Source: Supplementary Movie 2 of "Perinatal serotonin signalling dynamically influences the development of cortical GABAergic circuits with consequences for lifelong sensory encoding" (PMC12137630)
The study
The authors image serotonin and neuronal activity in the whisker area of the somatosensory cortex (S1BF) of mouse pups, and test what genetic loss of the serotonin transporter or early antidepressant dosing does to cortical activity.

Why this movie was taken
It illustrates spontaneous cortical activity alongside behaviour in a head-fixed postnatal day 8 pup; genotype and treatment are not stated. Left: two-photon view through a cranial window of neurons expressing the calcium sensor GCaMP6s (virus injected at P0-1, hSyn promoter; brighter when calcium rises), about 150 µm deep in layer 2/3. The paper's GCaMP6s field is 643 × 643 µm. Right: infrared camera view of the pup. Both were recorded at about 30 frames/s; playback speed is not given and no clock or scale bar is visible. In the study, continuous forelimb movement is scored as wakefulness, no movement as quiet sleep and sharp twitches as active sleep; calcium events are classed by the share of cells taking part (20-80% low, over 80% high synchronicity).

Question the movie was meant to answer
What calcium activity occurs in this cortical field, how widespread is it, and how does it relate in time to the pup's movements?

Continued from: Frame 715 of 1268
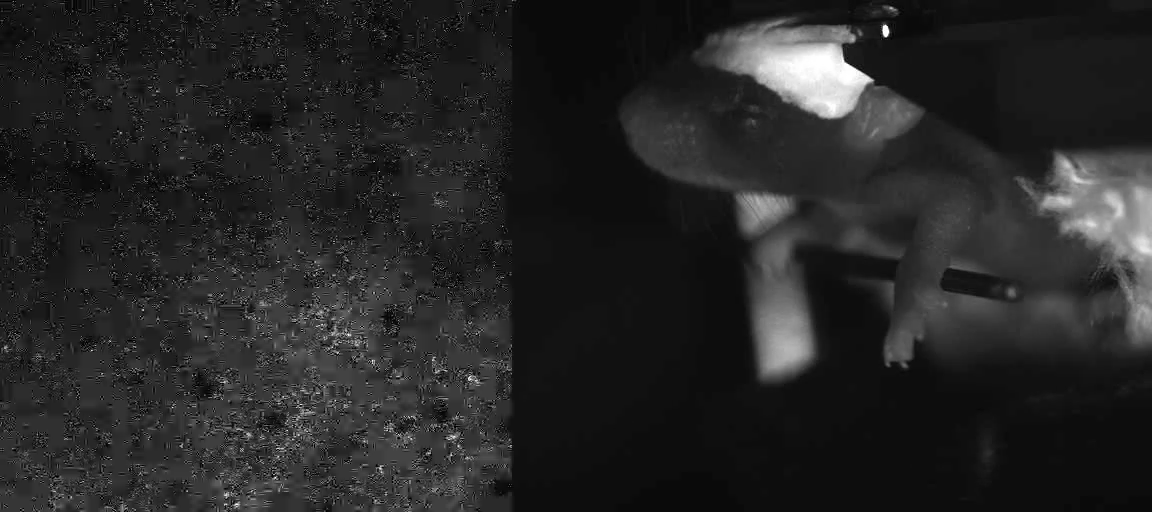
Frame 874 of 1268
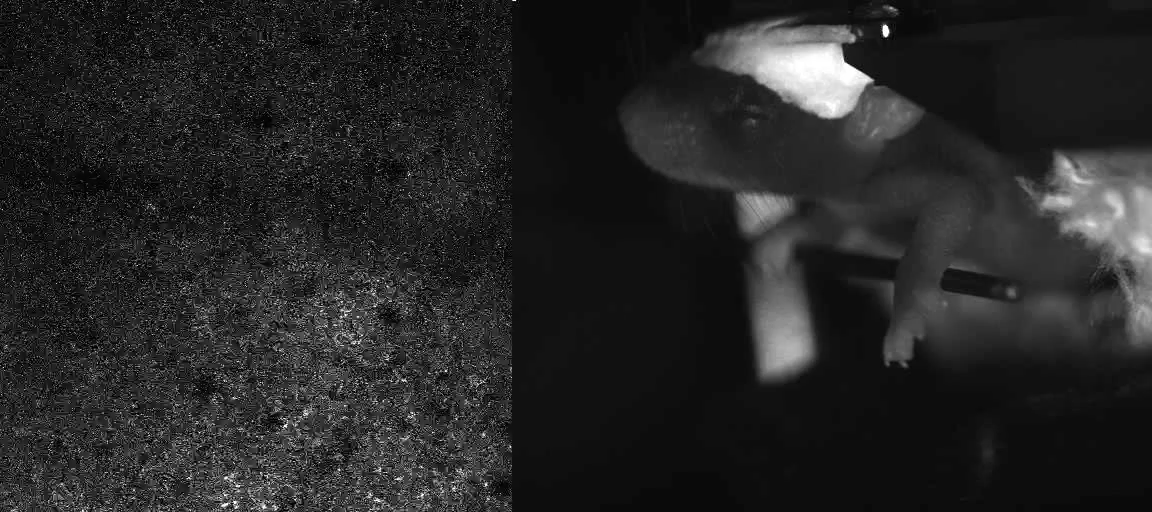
Layer 2/3 neurons along one edge of the field now fire in a bout of their own, the third of the movie, while both earlier sites stay quiet. GCaMP6s steepens after about frame 724, peaks near frames 748 to 769 at roughly 60% above rest in the outer strip and 90% in one corner, and is still about 30% up at frame 874. Several soma-sized spots in the adjoining tissue brighten as well, so cell bodies take part.

The corner peaks first, the rest of the edge about twenty frames later and tissue further into the field later still. If playback is near real time, that is a lag of over half a second, slow enough for activity to spread through local connections or for thalamic input to reach these sites in turn. The bout runs off the field, so its core probably lies outside and its true size is unknown. Its slow rise and long decay suggest repeated or drawn-out firing.

Neither the forelimb nor the tracked whisker moves noticeably around this onset, and the tissue does not shift, so the rise is not a motion artefact. A hidden movement could still contribute, but this bout may be driven centrally.

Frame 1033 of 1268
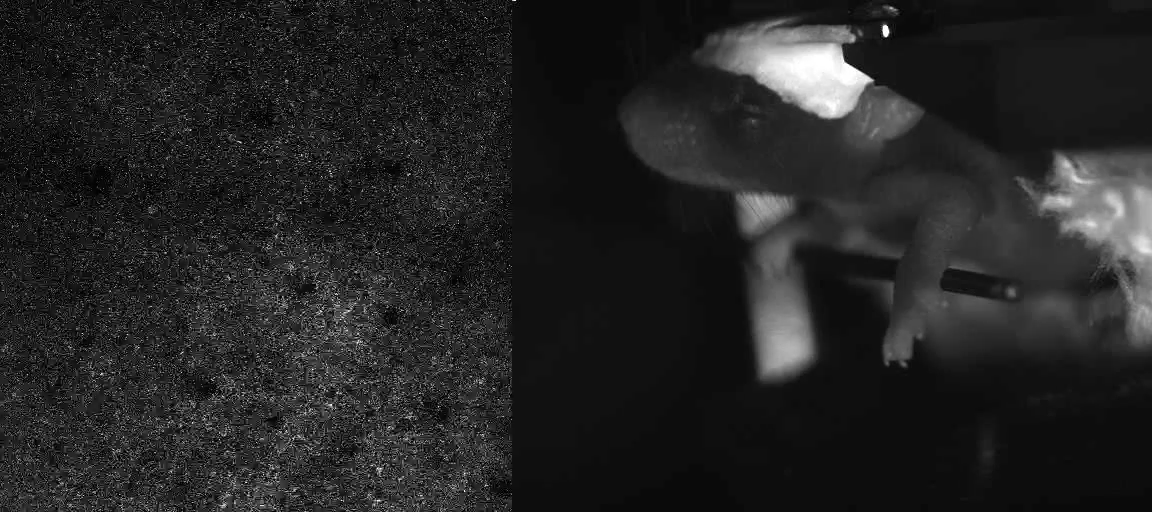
The edge bout drains away, and the layer 2/3 network returns to rest. Its GCaMP6s falls from about 30% above baseline at frame 874 to about 10% by frame 940 and is almost gone by frame 1000. If playback is near real time, the signal has taken some eight seconds to clear from its peak, longer than either earlier bout needed to lose most of its signal. Sustained or repeated firing therefore probably shaped it, beyond slow sensor decay alone. No other group rises with it; brief or sparse single-cell firing could still be missed.

The soma beside the first bout's core has now dimmed to the level of its surroundings, more than twenty seconds after that bout. Its calcium seems to have fallen slowly, as in a neuron that kept firing or clears calcium poorly.

The forelimb holds its pose and the whisker shows no step as clear as those at the first two bouts. In other work, twitches during active sleep send sensory feedback to the cortex, so their absence may help explain the present silence. The edge bout also arose without one, so stillness alone does not decide whether the network fires.

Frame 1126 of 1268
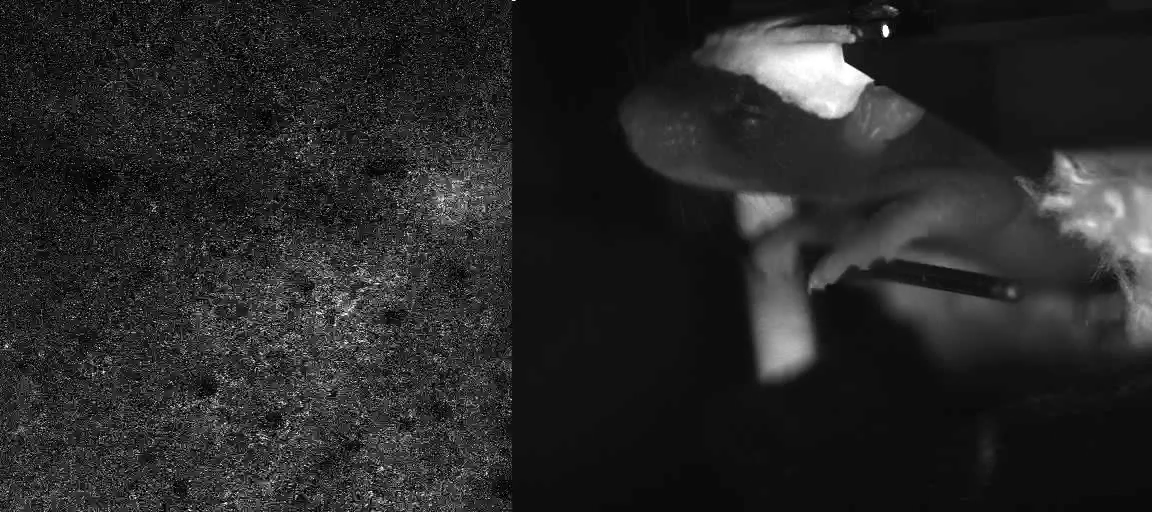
Layer 2/3 activity rises again, and the pup then swings its forelimb for the first time. GCaMP6s near the field edge starts to climb at about frame 1105 and is already a quarter above rest at frame 1111. The limb still hangs at frame 1114 and is displaced at frame 1117, and the whiskers swing from about frame 1120. If playback is near real time, calcium thus leads the visible limb movement by about 0.4 seconds, and sensor lag puts the spikes earlier still. Feedback from this limb swing cannot have started the bout. Arousal, a motor-related command or a hidden movement remain possible, and feedback may add to it once movement begins.

By frame 1126 the bright patch is roughly 100 µm wide and more than twice its resting signal. The hazy tissue at mid-field is about half above rest, and distant tissue has begun to lift slightly, by 10 to 15%, after the limb moved. The dark gaps shift by under 2 µm, too little to explain these rises.

A displaced pose cannot by itself separate a twitch from waking, although the limbs and whiskers all join in.

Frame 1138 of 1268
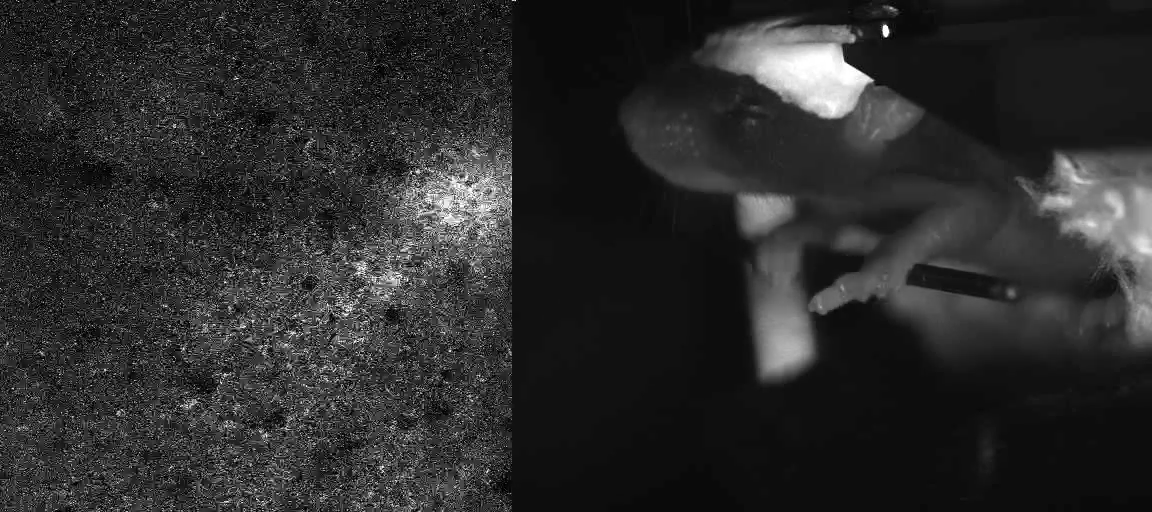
This fourth bout now builds strongly while the pup keeps moving its forelimb and swings its whiskers forward. GCaMP6s brightens progressively in the group near the field edge, whose active area widens to roughly 150 µm. A smaller group about 140 µm away, toward mid-field, becomes distinct over the same frames. Dimmer tissue separates the two and no front crosses it, so input reaching both sites fits better than spread from one to the other, though weak or fast spread could be missed. The rest of the layer 2/3 network also lifts, by roughly 20 to 40% depending on place, so a weak, field-wide activation accompanies the strong local one.

The forelimb drops, lifts and reaches forward again within twelve frames, about 0.4 seconds if playback is near real time. Repeated repositioning makes a single sharp twitch less likely and favours the start of waking movement, although a cluster of twitches remains possible. Because this is whisker cortex, the whisker swing may drive the cells more directly than forelimb feedback. A broad, weak rise alongside movement also suits arousal. Sensor lag prolongs the rise.

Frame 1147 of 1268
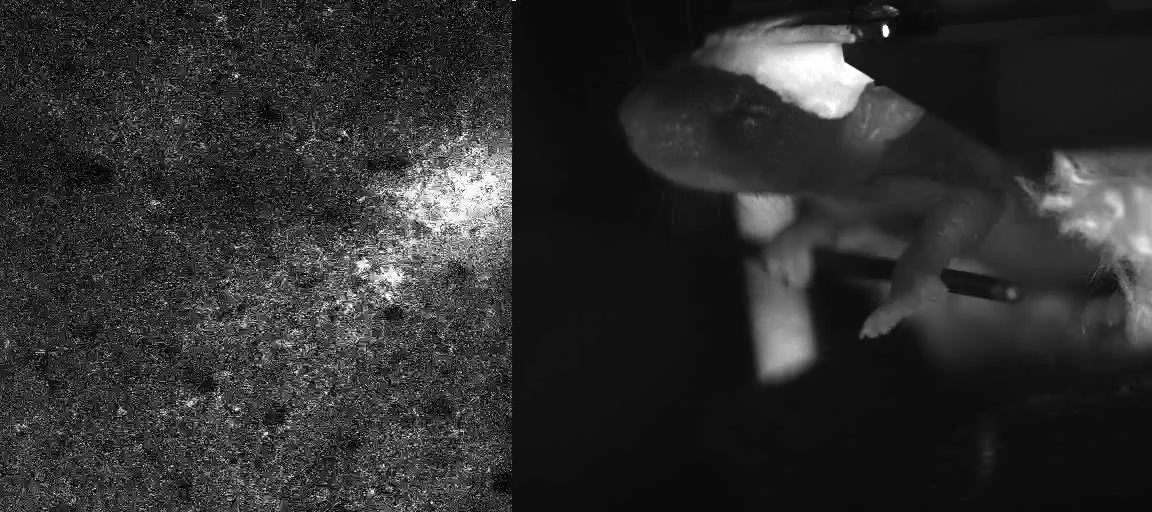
The fourth bout keeps strengthening, so these layer 2/3 neurons are probably still receiving input. GCaMP6s in the edge group brightens further by frame 1147 and its border extends toward mid-field, while the distant network rises to as much as half above rest. If playback is near real time, the climb has now lasted over a second, much longer than the second bout's. Repeated volleys therefore fit better than one brief volley plus sensor lag, although late recruitment of more cells could also prolong it.

In the smaller group, two compact, roughly soma-sized spots about 30 µm apart sharpen out of the glow, so a few cell bodies probably take part strongly. The tissue between the groups is still dimmer.

The near forelimb drops back from its reach and then slows, the far paw also shifts, and the whiskers stay swung forward. Movement of several body parts strengthens the case for waking. Calcium began rising before the limb swung, so limb feedback is more likely to reinforce this bout than to have started it.

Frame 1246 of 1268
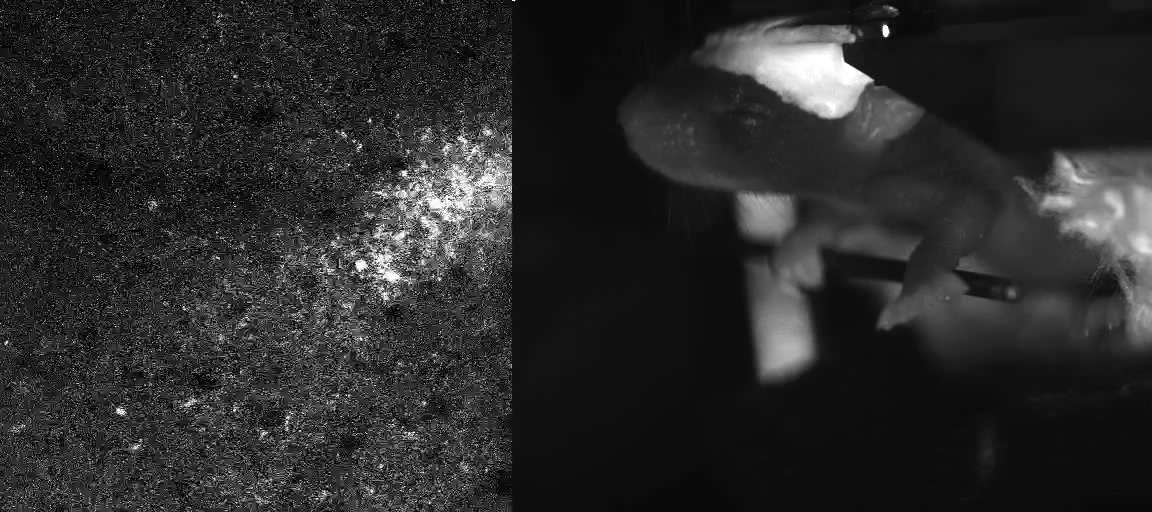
The fourth bout peaks and begins to wind down, after recruiting the tissue that had separated its two groups. GCaMP6s fills that gap by frame 1163, joining them into one band about 280 µm long that runs off the field edge. My two-site reading therefore looks too strong: this may be one active domain with unevenly timed or unequal recruitment, and local excitation could have bridged the gap. Outside the band the rise is weak but broad: at the peak nearly nine tenths of the field is at least a fifth above rest, yet only about an eighth has doubled. Scattered somata far from the band brighten too, so this is unlikely to be stray light alone.

The band is strongest around frames 1163 to 1180, then loses over a third of its rise in roughly two seconds if playback is near real time. The distant signal peaks slightly earlier and falls faster. Neuropil glow thins first, leaving several somata distinct, including the pair toward mid-field, so these cells took part strongly or clear calcium slowly.

The forelimb draws back slightly by about frame 1180, then stays nearly still, while the whiskers drift slowly back. Activity and movement thus subside together, consistent with shared arousal or sensory feedback; so short a movement makes sustained waking less certain.

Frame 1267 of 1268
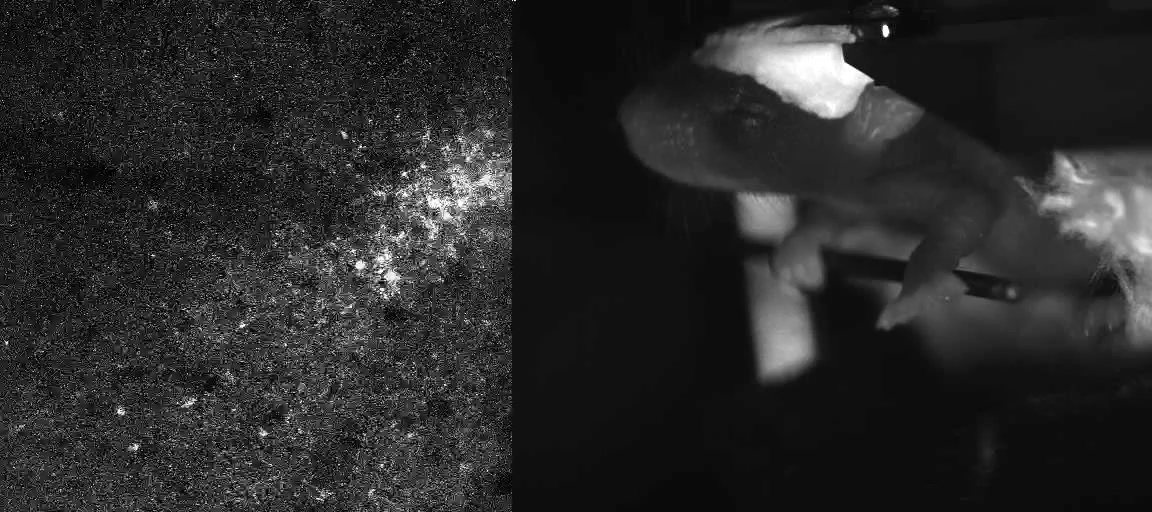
The fourth bout is still winding down when the movie ends, with the layer 2/3 band at about half its peak rise, roughly three seconds after the peak if playback is near real time. Its neuropil fades while the somata toward mid-field stay bright, so slow clearance, strong labelling or some continued firing could all sustain them. No new group joins, and the forelimb stays still although the whiskers keep shifting slightly. The limb movement lasted only a second or two, too short to establish sustained waking.

Across the movie, four irregular bouts each have a local core, and they differ in how far weaker recruitment reaches: least in the first and in the edge bout, across a long band in the second, and over most of the field in the last. The first two start together with small whisker movements while the forelimb is still, the edge bout starts with no movement I can see, and the last begins before the limb swings. Whisker movement without a response also occurs twice. Thalamic drive and local coupling probably generate all four, with whisker feedback a plausible trigger for the first two and arousal perhaps widening the last.

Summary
Layer 2/3 neurons in this P8 whisker cortex fire in bouts with local cores, separated by irregular pauses. Thalamic volleys, strengthened by local connections, probably recruit each group, while inhibition or restricted input probably confines its core. GCaMP6s reports the resulting calcium entry and its slower clearance.

Assuming playback near real time, the movie opens with the tail of an earlier event. A group at the field edge fires from 6.6 s (frame 197), peaks near 7.3 s and fades over several seconds. A second group, an oval of about 260 by 130 µm with weaker flanks, starts at 12.3 s (frame 370), peaks near 13 s and leaves a tail beyond 18 s. A slow third bout along another edge creeps up from about 21 s (frame 640), steepens at 24 s, peaks near 25.5 s and clears by about 33 s. A fourth begins at 36.8 s (frame 1105), grows into a band about 280 µm long with a weak rise over most of the field, peaks near 39 s and is still fading at 42 s.

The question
The movie shows spontaneous multi-neuron calcium bouts. The share of field rising by at least a fifth is about 23% in the first, 44% in the second, 19% in the edge bout and 87% in the fourth; the share that at least doubles is only 6, 15, under 1 and 13%. In the paper's high-synchronicity movie, over three quarters of the field doubles. After subtracting local neuropil, roughly a fifth, a third, a quarter and half of soma-sized sites respond. These are proxies, not the study's cell counts, but none looks like an over-80% event in cells. The authors label the movie low-synchronicity events after whisker twitches in active sleep, which fits the first two bouts.

Those two start within about a tenth of a second of small whisker movements while the forelimb is nearly still. Whisker movements near frames 121 and 490 bring no response, and the edge bout has no visible movement at its onset, so whisker movement is neither sufficient nor always visible. The fourth bout rises about 0.4 s before the forelimb swings, so that swing did not start it. One pup with few events cannot establish cause, or show serotonin's role.

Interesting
1. The cores of the second and fourth bouts occupy adjoining territories, but the second's weaker flank overlaps the fourth's (frames 385 and 1165). They may follow neighbouring barrel-related columns with spillover. I am fairly sure of the separate cores, unsure of their cause. Repeated recordings aligned to a thalamic-axon or postmortem barrel map would test it.

2. The fourth bout climbs for over a second, against under half a second for the second, and brings a weak rise across the field that develops as the limbs and whiskers move. Repeated input plus arousal may explain both. Confidence is low to moderate, with one such event and a tissue shift of about 6 µm, although the shift was allowed for. Many bouts, whisker tracking and electrophysiology would test it.

3. One soma beside the first core brightens with that bout, stays bright for over six seconds after its neighbours fade, then dims gradually over some twenty seconds. Prolonged firing or slow calcium clearance fits better than constant high expression. Confidence is moderate for the time course and low for the cause. Uncompressed data with a calcium-independent red label, or a patch recording, would distinguish these.

